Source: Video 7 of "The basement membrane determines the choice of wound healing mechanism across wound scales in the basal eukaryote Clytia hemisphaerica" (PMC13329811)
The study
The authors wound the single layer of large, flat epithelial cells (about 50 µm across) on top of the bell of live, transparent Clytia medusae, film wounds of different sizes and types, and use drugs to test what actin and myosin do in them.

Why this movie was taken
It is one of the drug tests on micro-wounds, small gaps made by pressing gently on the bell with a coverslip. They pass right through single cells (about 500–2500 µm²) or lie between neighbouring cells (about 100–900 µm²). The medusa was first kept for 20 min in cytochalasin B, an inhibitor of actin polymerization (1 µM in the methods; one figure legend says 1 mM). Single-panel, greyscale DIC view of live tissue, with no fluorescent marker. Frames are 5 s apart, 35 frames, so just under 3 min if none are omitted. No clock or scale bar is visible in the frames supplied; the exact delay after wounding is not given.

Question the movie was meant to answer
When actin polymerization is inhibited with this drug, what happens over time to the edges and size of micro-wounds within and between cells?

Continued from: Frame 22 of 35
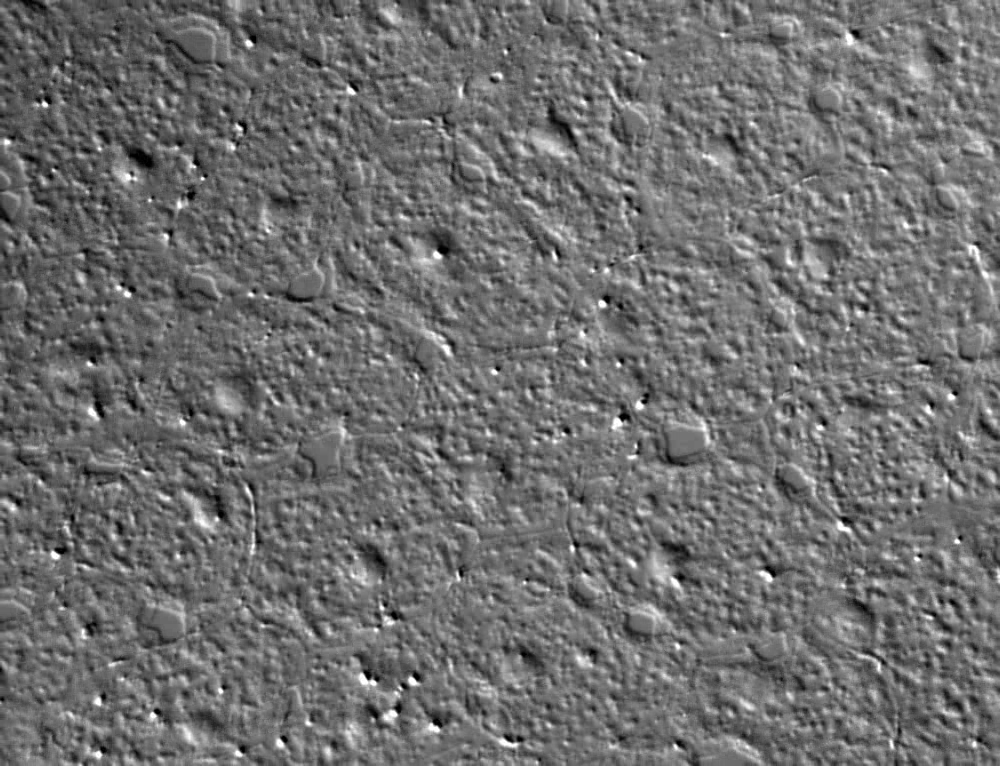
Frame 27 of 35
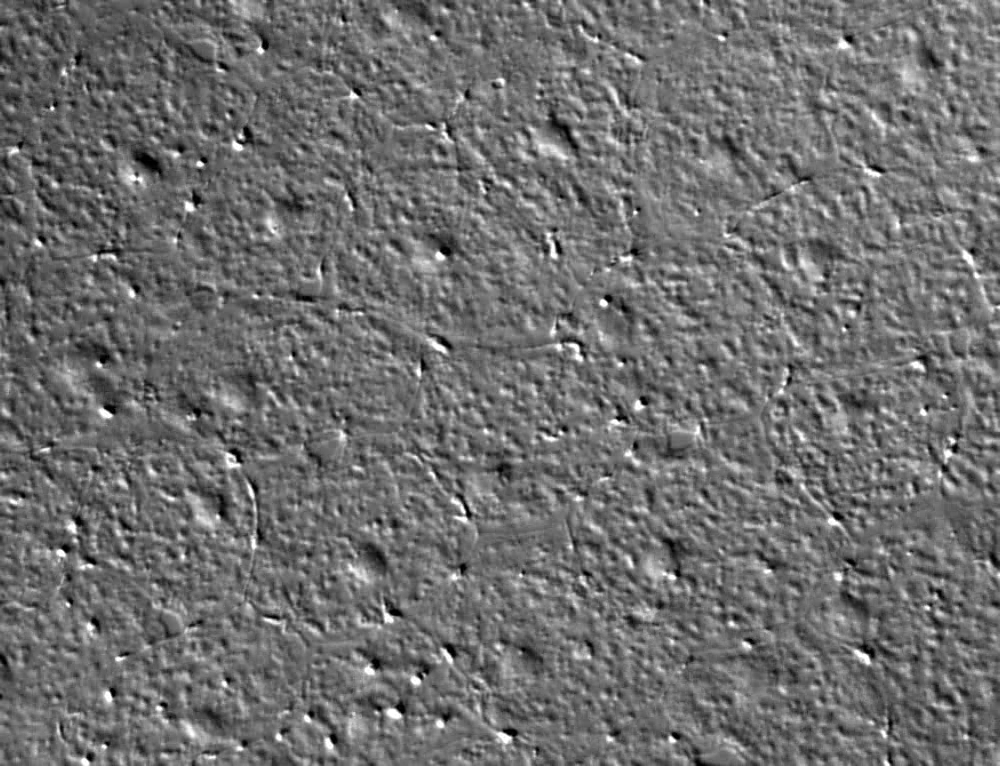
The epithelial cells have nearly finished covering the exposed matrix in cytochalasin B. Most of the small and mid-sized gaps left 25 s ago are gone, and the largest holes, which had lagged, shrink steadily to small wedges or faint ovals. They narrow frame by frame with no sudden snap, and the smaller ones go first, as expected if edges advance at similar speeds. The remnants are angular, including a wedge and a narrow L-shaped sliver on a cell border; since gaps reported to close by contraction turn angular too, this shape does not decide the mechanism.

A second process now shows. Granular cytoplasm lies over many former holes, and the closed sites become puckered, with fine ripples, radial creases and sharper relief points along cell borders. Their relief grows relative to the surrounding cytoplasm even through a softer-focused frame, so membrane or cortex is really being gathered where edges have met. In earlier work, larger wounds here contract along the seam once lamellipodia meet, and that step needs myosin II [PMC5735930]; something similar may be happening in these drugged cells.

No closed site visibly reopens, suggesting that the new cover is holding, although DIC cannot show sealed junctions.

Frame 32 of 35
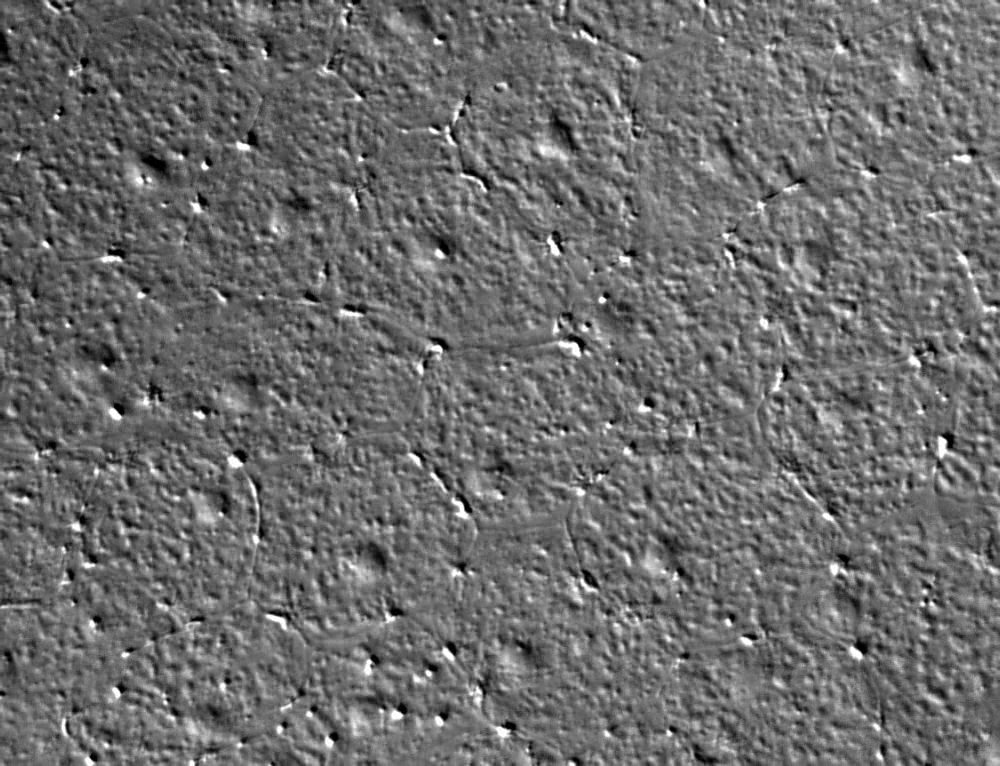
The epithelial cells finish closing: nearly all the last exposed matrix is covered about two and a half minutes into filming, despite cytochalasin B. The remaining wedges and faint ovals shrink away within roughly the first 15 s, and the L-shaped sliver on a cell border loses its smooth floor, leaving only a short, crease-like trace. Granular cytoplasm lies over these sites, some with fine radial creases.

The sheet again reads as continuous polygonal cells, including where rows of border gaps had been. Puckers along the borders, many at former gaps, go on building up step by step while the texture of the cytoplasm around them hardly changes, so this is not focus. Membrane or cortex is being bunched where edges have met. Contraction of actin and myosin along new seams is the likeliest cause, because earlier work saw such puckers after contact and lost that contraction in the myosin inhibitor blebbistatin [PMC5735930], but nothing here reports myosin. The puckers have no smooth floor, so they are not reopening wounds.

Any tension present gathers the new cover rather than pulling it apart. Sealed junctions remain unproven.

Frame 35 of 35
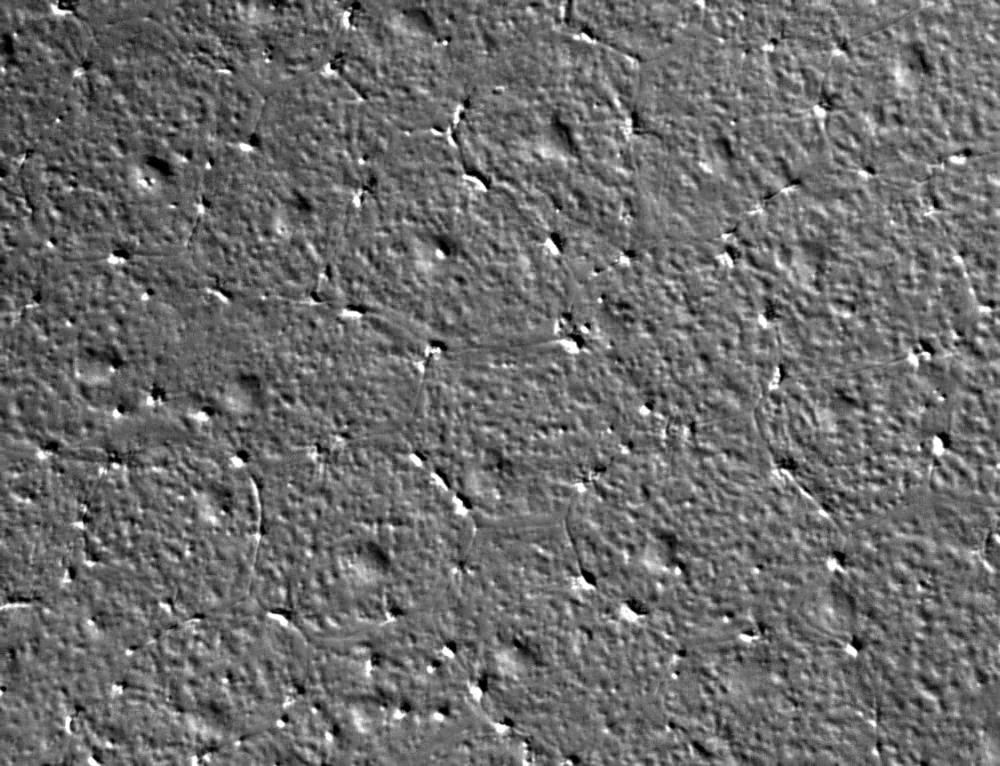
The epithelial cells keep their wounds closed to the end of the movie, about 170 s in. No smooth matrix floor reappears within cells or along their borders, so the cytochalasin-treated sheet shows no sign of pulling itself back open.

The scars of closure are now what stand out. The larger former gaps, followed from the start, end on a compact pit or pucker, many with short radiating folds and most on cell borders or corners. Overall their relief changes little over these last 15 s; a brief softening and return of focus accounts for much of the step that is seen, though a few pits still sharpen and at least one neighbour becomes smaller. The gathering has therefore slowed and has not yet visibly relaxed across the sheet. In larger Clytia wounds, relaxation follows the seam contraction and leaves no scar [PMC5735930], so these puckers may be temporary.

Overall, this drug exposure leaves closure possible, with small gaps disappearing first and large ones last. Thin margins creeping over the matrix and inward movement of the thicker cytoplasm both took part. Residual actin assembly and actin and myosin contraction remain plausible drivers that DIC cannot separate, and it cannot confirm rebuilt junctions.

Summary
The exumbrellar epithelium is a single layer of large, flat cells over mesoglea. Gentle compression opened dozens of gaps in it, and its cells close nearly all of those in view within about 155 s despite cytochalasin B.

Closure runs from the first seconds without a pause. Nearly a fifth of the exposed floor is covered by 15 s, about half by 40–45 s, more than four fifths by 80 s and about 95% by 105 s. The edges of mid-sized and large gaps advance at the same speed, roughly 2–3 µm per minute if cells are about 50 µm across, so the order of closure follows initial size. Two movements add up: a thin margin creeps over the matrix ahead of the thicker rim, and the granular cytoplasm around the gap moves inward too, about half as far as the edge. As gaps close, puckers build up at the closure sites, most strongly from about 110 to 155 s. Nothing visibly reopens by 170 s.

Residual actin assembly could drive the thin margin. Contraction by existing actin and myosin could draw in the rim and gather the puckers; passive relaxation or an ineffective dose is also possible.

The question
The wound edges advance and the gaps shrink until they close, smallest first. The movie shows this clearly: frames 1 and 4 show the start, 11 the inner margins, 22 the late remnants, and 32–35 closure without lasting enlargement.

It answers the broader question only partly. In the study's untreated animals, most similar micro-gaps also close within about 2 min, so there is no sign of a strong delay here, but one animal each cannot exclude moderate slowing. The concentration is ambiguous and drug action is not verified, so closure does not prove that actin polymerization is dispensable. Gaps along borders clearly close, but which holes truly pass through single cells is uncertain. DIC also cannot identify the force or show sealed junctions. Outline shape does not help: the study's low latrunculin A gaps, reported to close by contraction without lamellipodia, also turn angular.

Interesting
1. Most larger gaps end on cell borders or corners (frames 1 and 35), and even the largest is only about a third of a cell wide. More gaps may therefore lie between cells than first appears. I am fairly confident for the border rows, less so for single large holes. Membrane or junction labelling before wounding would test this.

2. All 27 larger gaps that could be followed end on a pucker or crease in frame 35, and the puckers grow against unchanged surrounding texture, so focus does not explain them. Earlier work on larger Clytia wounds found a myosin II-dependent seam contraction after edges met, followed by relaxation [PMC5735930]. These may be the same step at small scale, still working in cytochalasin B. Myosin and actin labels, blebbistatin added with cytochalasin B, and longer filming would test it.

3. In the study's other cytochalasin B movie, large gaps stay open for most of an hour while micro-gaps beside them disappear. Rim contraction and a narrow margin may suffice over a few micrometres, while wide gaps need broad lamellipodia. This is a guess; the dose may differ between movies. Grading gap size in one drug-treated animal would test it.

